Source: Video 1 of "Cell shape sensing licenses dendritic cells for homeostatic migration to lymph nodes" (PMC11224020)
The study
The authors ask whether the physical constraints that dendritic cells (immune cells that patrol tissues) meet in tissue affect their behaviour. Most experiments squeeze cultured mouse dendritic cells to set heights; this movie shows cells in skin tissue.

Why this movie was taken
To observe dendritic cells in their natural surroundings and help choose the confinement heights. The dermis of an ear explant from a CD11c-YFP mouse, with no drug treatment stated, was filmed ex vivo by two-photon microscopy. Yellow/orange: CD11c-YFP dendritic cells. Gray: fibrillar collagen (second-harmonic signal). Blue: vessels, called lymphatics in the caption; the methods say anti-CD31 injected intravenously, so the vessel type is uncertain. Left: whole field; right: enlargement of the white box. One frame per 2 min; the printed clock runs from 00:00 to 03:04, apparently h:min. Scale bar 100 µm on the left; the enlargement's bar is also labelled 100 µm, which does not fit its magnification.

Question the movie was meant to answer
What shapes and widths do dendritic cells have in the dermis, and how do these compare over time?

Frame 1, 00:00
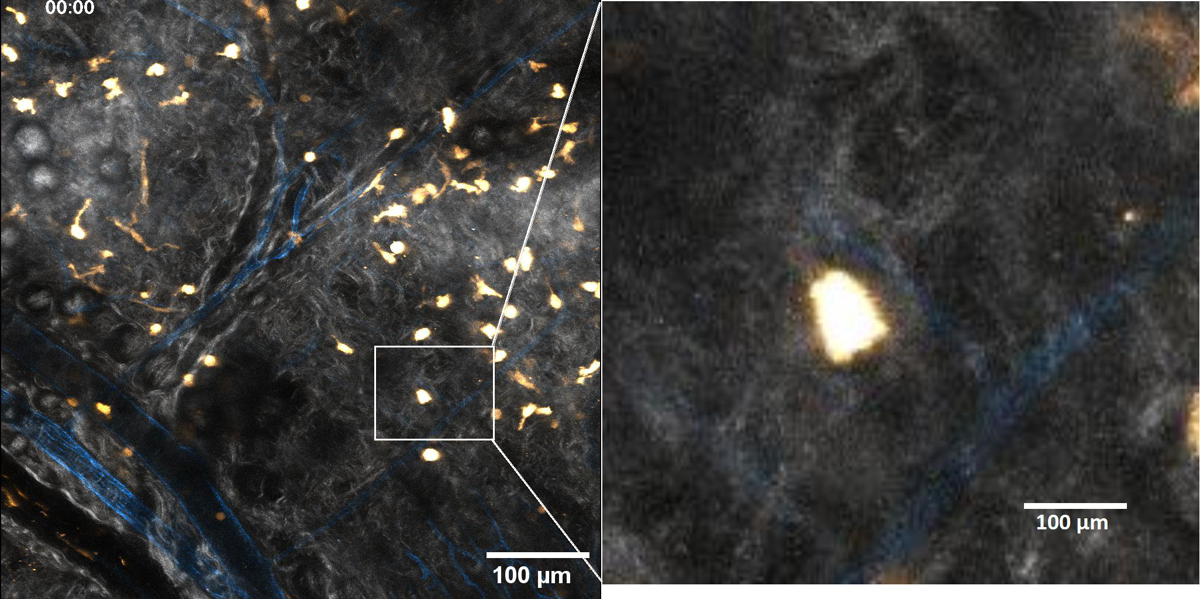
Dermal dendritic cells sample the skin for antigen, and some eventually carry it through lymphatics to the draining lymph node. To move, they must fit their soft bodies, and above all the bulky nucleus, through gaps in the collagen; actomyosin contraction and branched-actin protrusions supply the force and shape changes. Here CD11c-YFP fills these cells; in ear skin of this reporter mouse, macrophage-like dermal cells carried only about one fiftieth of the signal (PMC2583051), so the bright cells are most likely dendritic. Second-harmonic signal shows the fibrillar collagen, and anti-CD31 marks endothelium; if injected intravenously, it would favour blood vessels over lymphatics. The movie asks how narrow the cells become in this untreated explant, to guide the heights used for confinement in culture.

At the start, the population already holds many shapes. Most cells are compact or short-armed, scattered through the matrix and clustered near a branching vessel, while a few stretch into thin, dimmer processes several tens of micrometres long, probably threading between fibres or along structures there. The boxed cell is compact and blunt-cornered, roughly 12–14 by 17 µm by the left-hand scale, and lies beside a fine CD31-positive branch without a long protrusion. It is therefore not visibly squeezed in this plane, but one frame cannot show whether it is resident, pausing or migrating, and its saturated signal may exaggerate its width.

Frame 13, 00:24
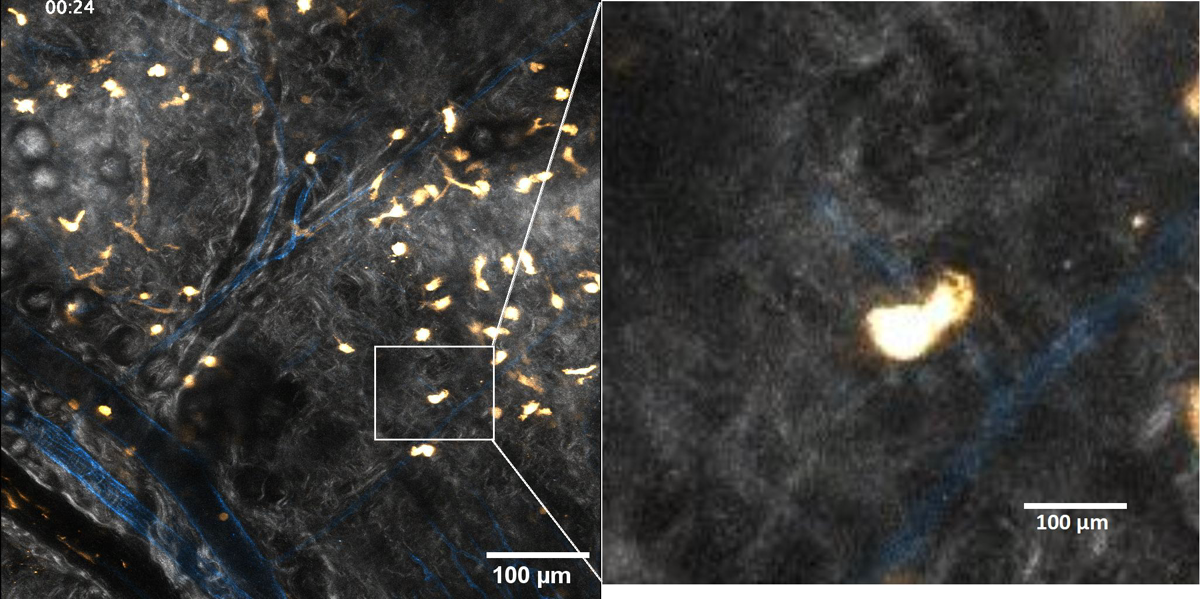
The boxed dendritic cell breaks its compact symmetry and begins to advance, so it was probably pausing earlier. For about 12 minutes it mostly sharpens one corner. By 00:16 it tapers to a tip about 3 µm wide, and by 00:20 this tip has swollen into a lobe while a small, ring-like side protrusion appears. By 00:24 the side protrusion is gone and the lobe has lengthened and turned, crossing the fine CD31-positive branch in projection. Extending one front while withdrawing a rival suggests path sampling, probably by branched actin, with actomyosin bringing the body forward.

The cell is now about 22 µm long, with a 6–7 µm lobe ahead of a rear about 9 µm wide that may hold the nucleus, and its centre has moved some 14 µm. Dim pockets in the lobe could be membrane folds or macropinosomes; cultured immature dendritic cells form macropinosomes at their front (PMC4491822).

Elsewhere, the neighbour just below the box becomes two-lobed, whereas many cells, including the long, thin ones, barely move. Shape change is therefore not synchronized across the dermis.

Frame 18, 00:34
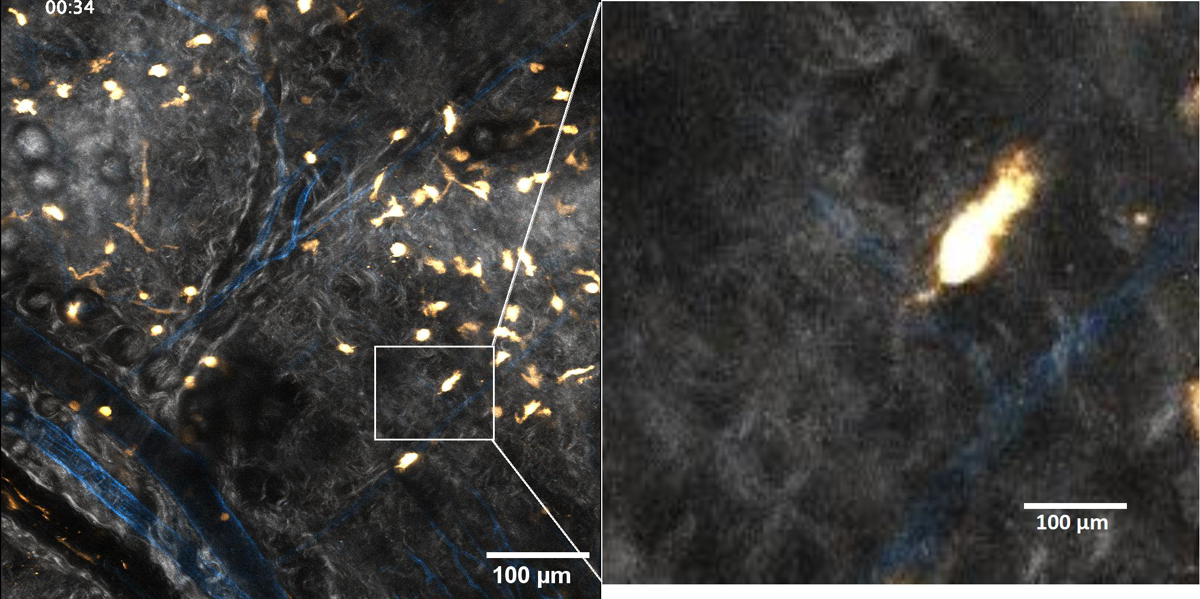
The boxed dendritic cell turns its exploratory lobe into sustained, polarized migration. The lobe swings to a new heading by 00:26, then lengthens; the wide rear follows, and the bent body straightens into a spindle by 00:32. Its centre moves about 19 µm in 10 minutes, roughly parallel to the larger CD31-positive vessel rather than into it.

At 00:30 a neck about 4–5 µm wide separates a rounded tip from the body, but it has broadened by 00:32 as the cell advances. This could be passage through a tight gap, although a bulging lobe could look similar. By 00:34 the main body is about 27 µm long and 9–10 µm wide, trailing a thin tail, probably a still-attached rear. In cultured dendritic cells, myosin II at the back drives speed, whereas passing the nucleus through constrictions depends on Arp2/3-nucleated actin (PMC4796365); neither is labelled here. The pocketed front persists, supporting active ruffling or macropinocytosis.

The neighbour below travels some 15–18 µm in roughly the opposite direction, arguing against tissue drift, while the long, thin cells stay put.

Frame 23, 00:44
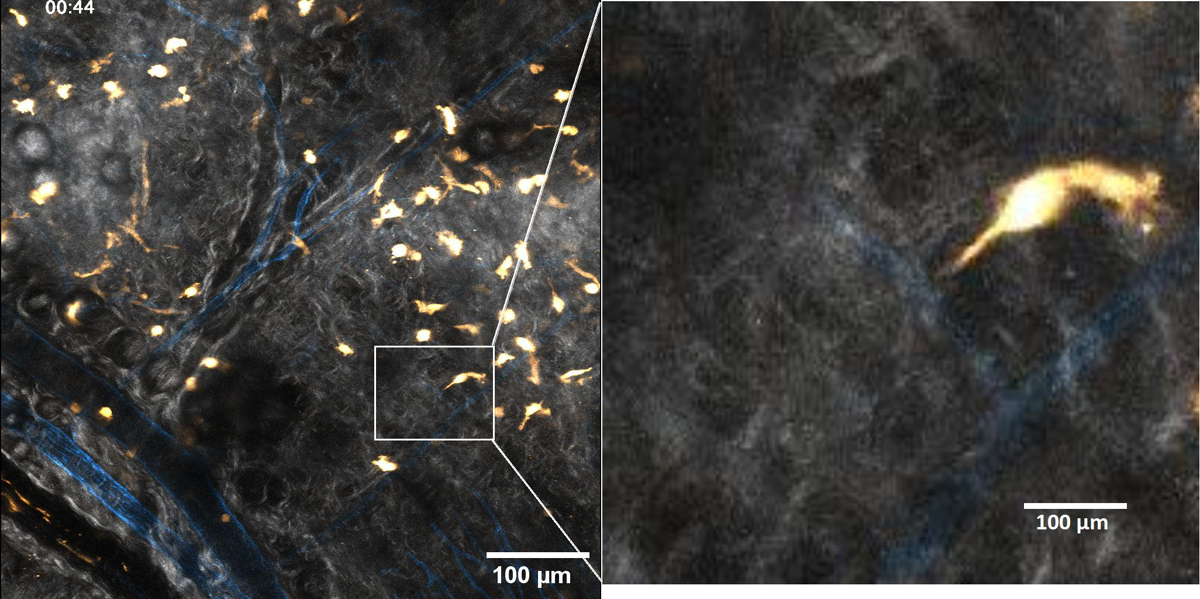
The boxed dendritic cell chooses between fronts and stretches over a tethered rear. At 00:36 its leading edge forks into two lobes. By 00:38 one dominates, and between 00:40 and 00:42 that arm bends sharply toward the larger CD31-positive vessel. Its frayed tip nears a small YFP-positive spot by 00:44 but has not clearly reached the vessel. Cultured dendritic cells likewise send protrusions into several paths and withdraw all but one (PMC7265309).

The tail end stays within about 3 µm of one place from 00:36 to 00:42 while the tail lengthens to about 13 µm, supporting the idea of an attached or snagged rear. By 00:44 the tail tip is dimmer and looks shorter, which could be partial release or a small change of focus. The body advances roughly 14 µm in total, but mostly before 00:40, then nearly stalls. Adhesion, or a nucleus resisting a narrow bend, could explain this; neither is labelled.

The cell now spans about 45–48 µm along its curve: a tail about 2 µm wide, a body of 8–9 µm and an arm of 4–5 µm. One cell thus combines several widths. The neighbour below moves another 20 µm or so away.

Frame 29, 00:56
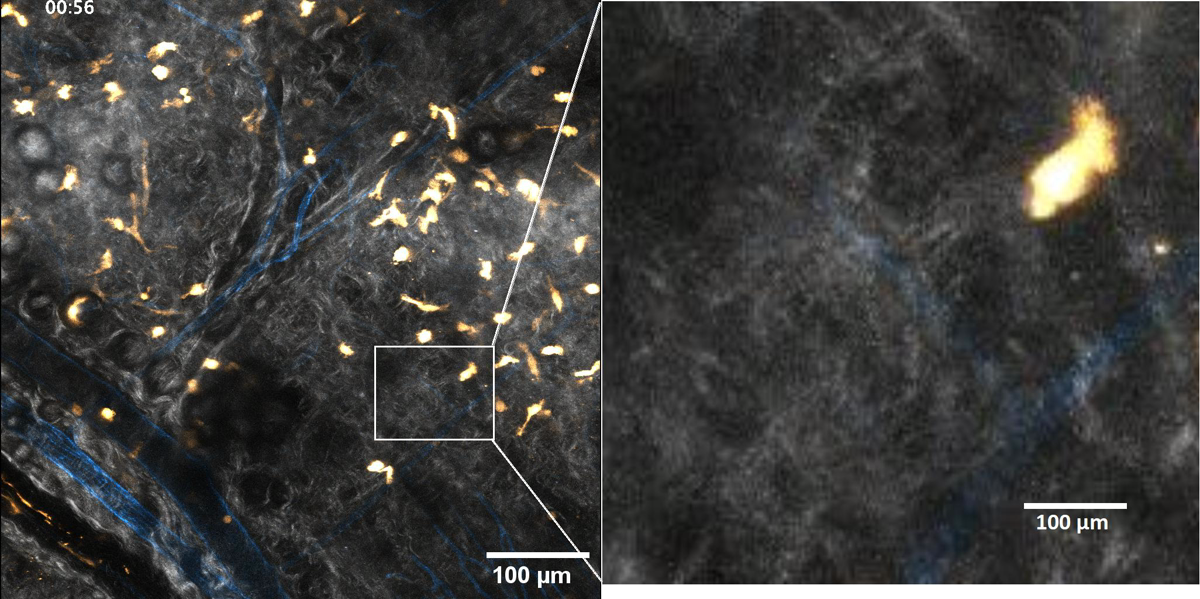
The boxed dendritic cell abandons the arm it sent toward the larger CD31-positive vessel, then frees its rear and shortens. At 00:46 the arm pinches behind its terminal lobe; by 00:48 it has withdrawn, leaving the small YFP-positive spot as a separate object, and a new front opens away from the vessel. The front swings back at 00:50–00:52, then away again by 00:54, so path choice remains unsettled.

The tail is still held at first, reaching about 14 µm near the fine CD31-positive branch at 00:48. Between 00:50 and 00:52 its end moves roughly 14 µm forward, leaving a stub that is absorbed by 00:54. Such abrupt recoil suggests release of an adhesion or snag with actomyosin contraction, though part of the tail may have left the plane.

The body advances only about 8 µm, without a clear surge upon release. The cell shrinks from about 43 to 23 µm end to end, while its body stays 8–9 µm wide: shortening mainly reclaims the thin extensions. The neighbour below changes shape but now largely stays put.

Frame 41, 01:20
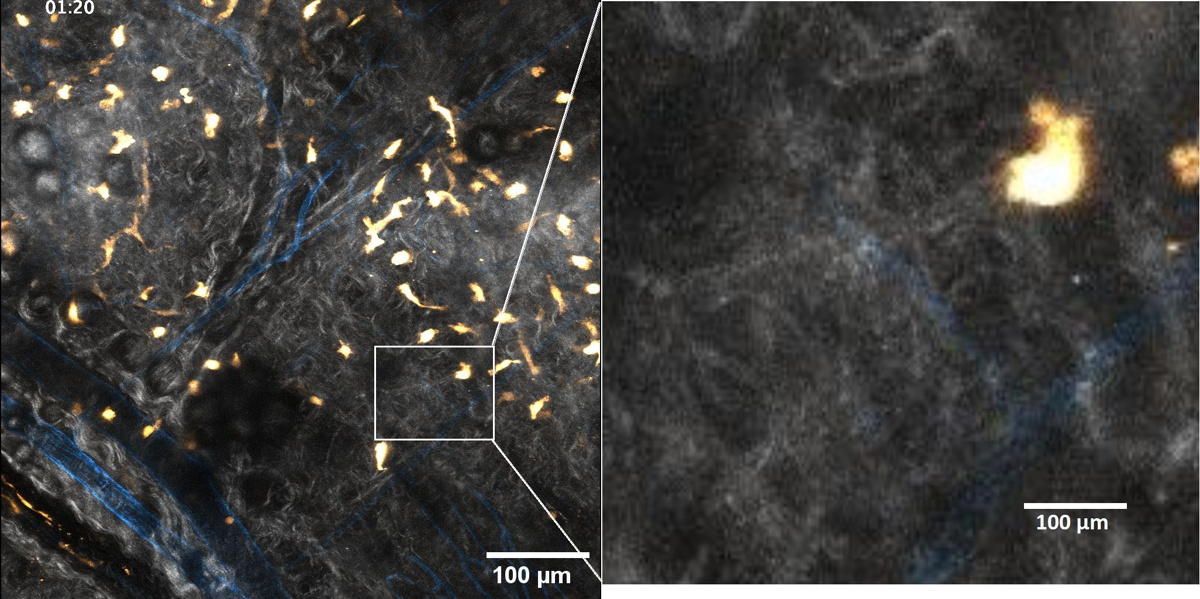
The boxed dendritic cell has switched from travelling to probing in place: it keeps remaking protrusions, but its body shifts only about 5 µm net in 24 minutes. It draws in by 01:00, sends out a tapered, dim arm and stretches to about 25 µm at 01:04, then shortens to a blunt block roughly 18 by 11 µm at 01:08. Two short fronts emerge side by side at 01:12. By 01:16 one arm dominates and the cell is L-shaped; by 01:20 the opposite foot has been absorbed and the arm's tip has split. Branched actin is probably still building fronts, without stable polarity or a lasting rear to turn them into travel. Blocked paths could explain the pause, and so could antigen sampling: in cultured immature dendritic cells, myosin IIA drawn to the front favours uptake and slows migration (PMC4491822).

The body is now rounder and about 11 µm wide, against 8–9 µm while the cell was stretched, so narrowing accompanied elongation.

Elsewhere, a compact cell appears to leave a CD31-positive branch, covering roughly 35 µm, mostly after 01:08. The neighbour below backtracks about 15 µm and lengthens into a spindle. Pausing is thus individual, not a decline of the whole explant.

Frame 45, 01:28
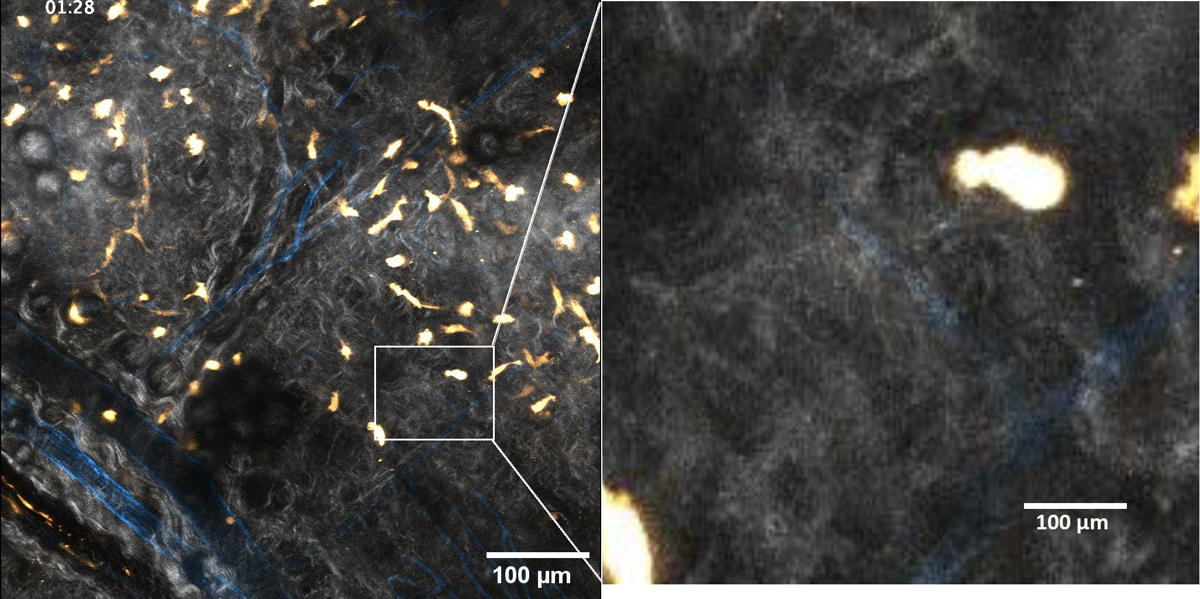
The boxed dendritic cell settles its competition between fronts and begins to repolarize, so the earlier stall was a pause with probing. Its dim arm shortens at 01:22, while a small foot appears on the opposite side. The foot disappears and the arm swells again by 01:24. Only then does a knobbed lobe open sideways, toward the fine CD31-positive branch: its tip advances 6–7 µm by 01:26 while the main body barely shifts. By 01:28 the old arm is absorbed and the rear follows by about 4 µm, consistent with branched actin setting a new front and actomyosin then drawing in the rest.

The cell is now about 22 µm long, with a 9–10 µm body and a 6 µm lobe, supporting the link between elongation and narrowing. It may also have tilted into the imaging plane.

The spindle-shaped neighbour below advances about 20 µm into the box, 12–14 µm wide; another cell, beside the dark rounded structure, moves some 17 µm and elongates.

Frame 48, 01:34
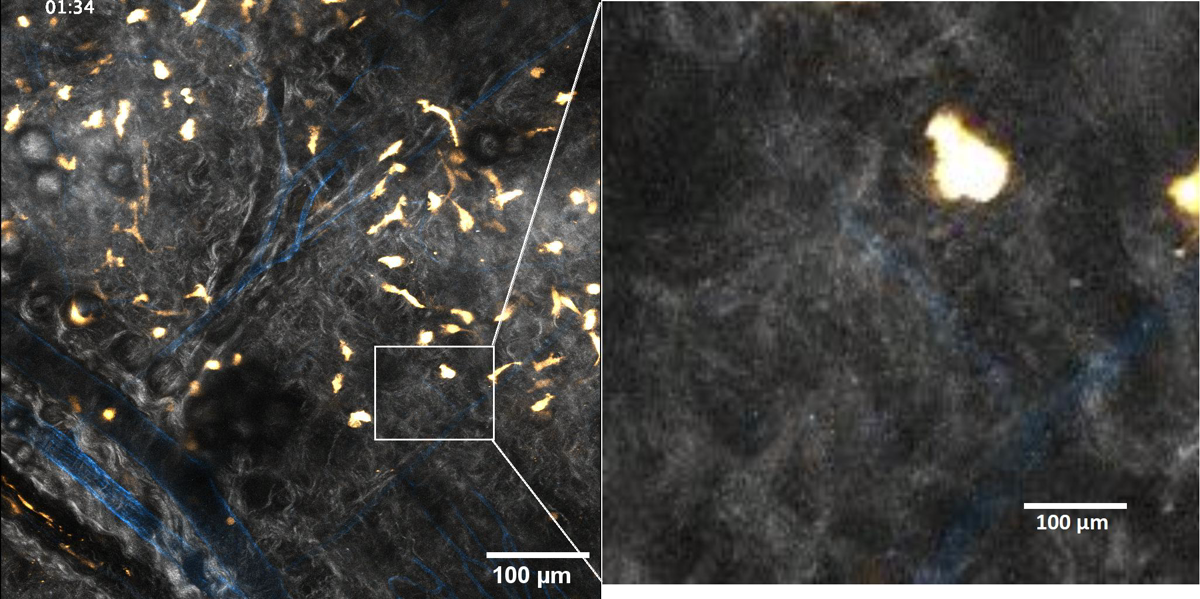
The boxed dendritic cell converts its repolarization into a short step, then redirects again. Its knobbed front leads at 01:28–01:30 while a dimmer bump opens on the flank facing away from the vessels. By 01:32 the knob has been absorbed into an oval body and a dim protrusion caps its leading corner; by 01:34 a bright lobe about 5–6 µm wide points away from the fine CD31-positive branch. The dim stage may be thin cytoplasm or a process partly out of plane.

The body and rear move together by roughly 10 µm, mostly before 01:32, leaving no tail. Weaker rear adhesion, with actomyosin contraction, could explain this smoother following. The cell is now about 18 µm long with a body near 11 µm, so shortening again accompanies broadening.

The neighbour below veers by about 45° and moves some 22 µm, cutting across the corner of the box and out through its adjacent side. Local path sampling probably explains these turns better than a strong shared directional cue.

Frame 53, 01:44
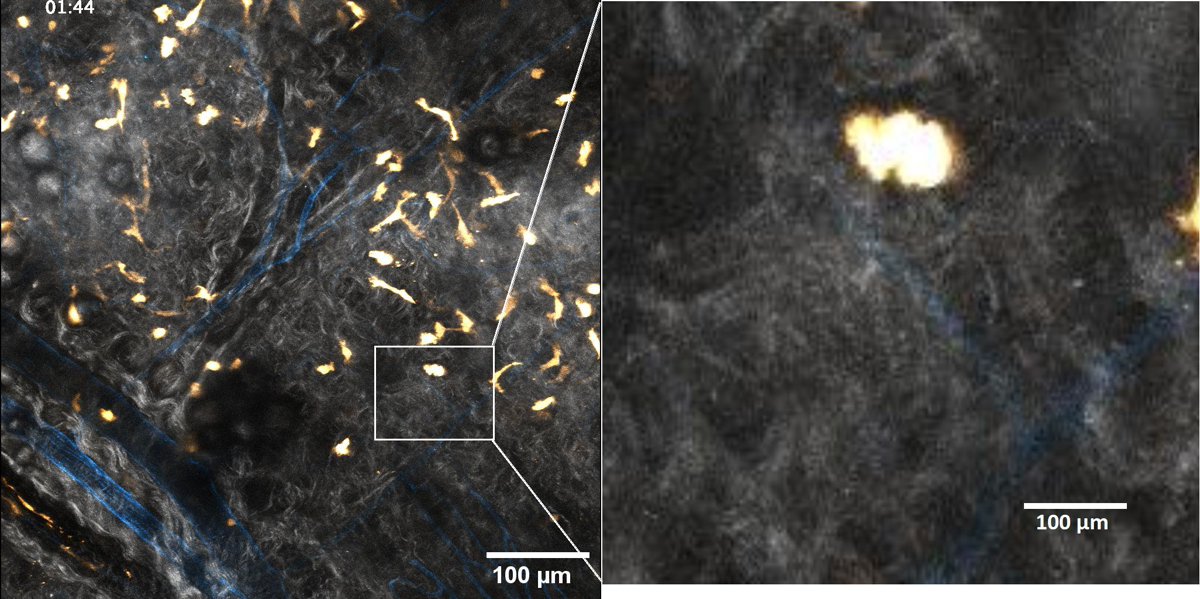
The boxed dendritic cell discards the front it had just built and moves under a rival one, so its heading is again settled by competition. At 01:36 its lobe lengthens to a frayed tip with a side spur. By 01:38 this has bent into a broad, dim veil, perhaps thin ruffling cytoplasm or a process partly out of plane, while a small bump opens on the opposite flank. By 01:40 the veil is gone and the bump is a lobe; the old front survives as a knob until about 01:42 and is absorbed by 01:44.

The body shifts about 12 µm toward the winning front without a tail, again suggesting weak rear adhesion. Shared membrane and actin could explain why one front grows as the other shrinks; so could active retraction, since in cultured dendritic cells losing microtubules from a protrusion triggers actomyosin contraction there (PMC7265309). The cell peaks near 24 µm long, then settles to about 22 by 12 µm, keeping an 11–12 µm body throughout.

The neighbour below turns by roughly a right angle and runs another 30 µm or so, back alongside the box in the direction it had come from, while the long, thin cells remain in place.

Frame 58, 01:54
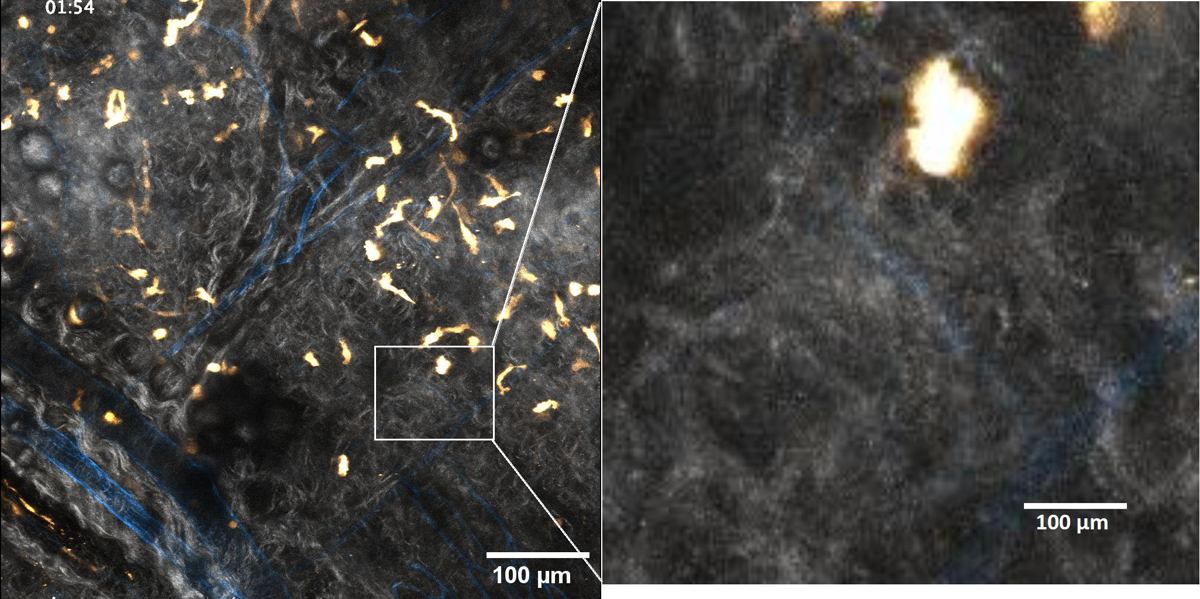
The boxed dendritic cell turns again, this time by pruning several fronts to one. At 01:46 it holds a tapered arm and two smaller bumps; by 01:48 the arm has been withdrawn and two lobes form a V facing away from the fine CD31-positive branch. By 01:50 one remains, dim and pocketed at its tip, probably an actin-rich ruffling edge. The leading edge gains roughly 8 µm, mostly by 01:50, while the rear holds until 01:52 and then follows by about 2–3 µm. This front-first order fits branched actin extending the lobe before actomyosin draws in the rear.

The cell peaks near 26 µm long. At 01:52 a 7 µm arm leads a 12–14 µm body; by 01:54 the arm has filled, leaving a cell about 19 by 15 µm. The bulky contents, perhaps including the nucleus, probably flowed forward, so the matrix there likely yields or leaves room.

The neighbour below moves another 17 µm or so away and elongates, prolonging its run. A cell far from the box bends into a loop around a dark gap, possibly a matrix structure.

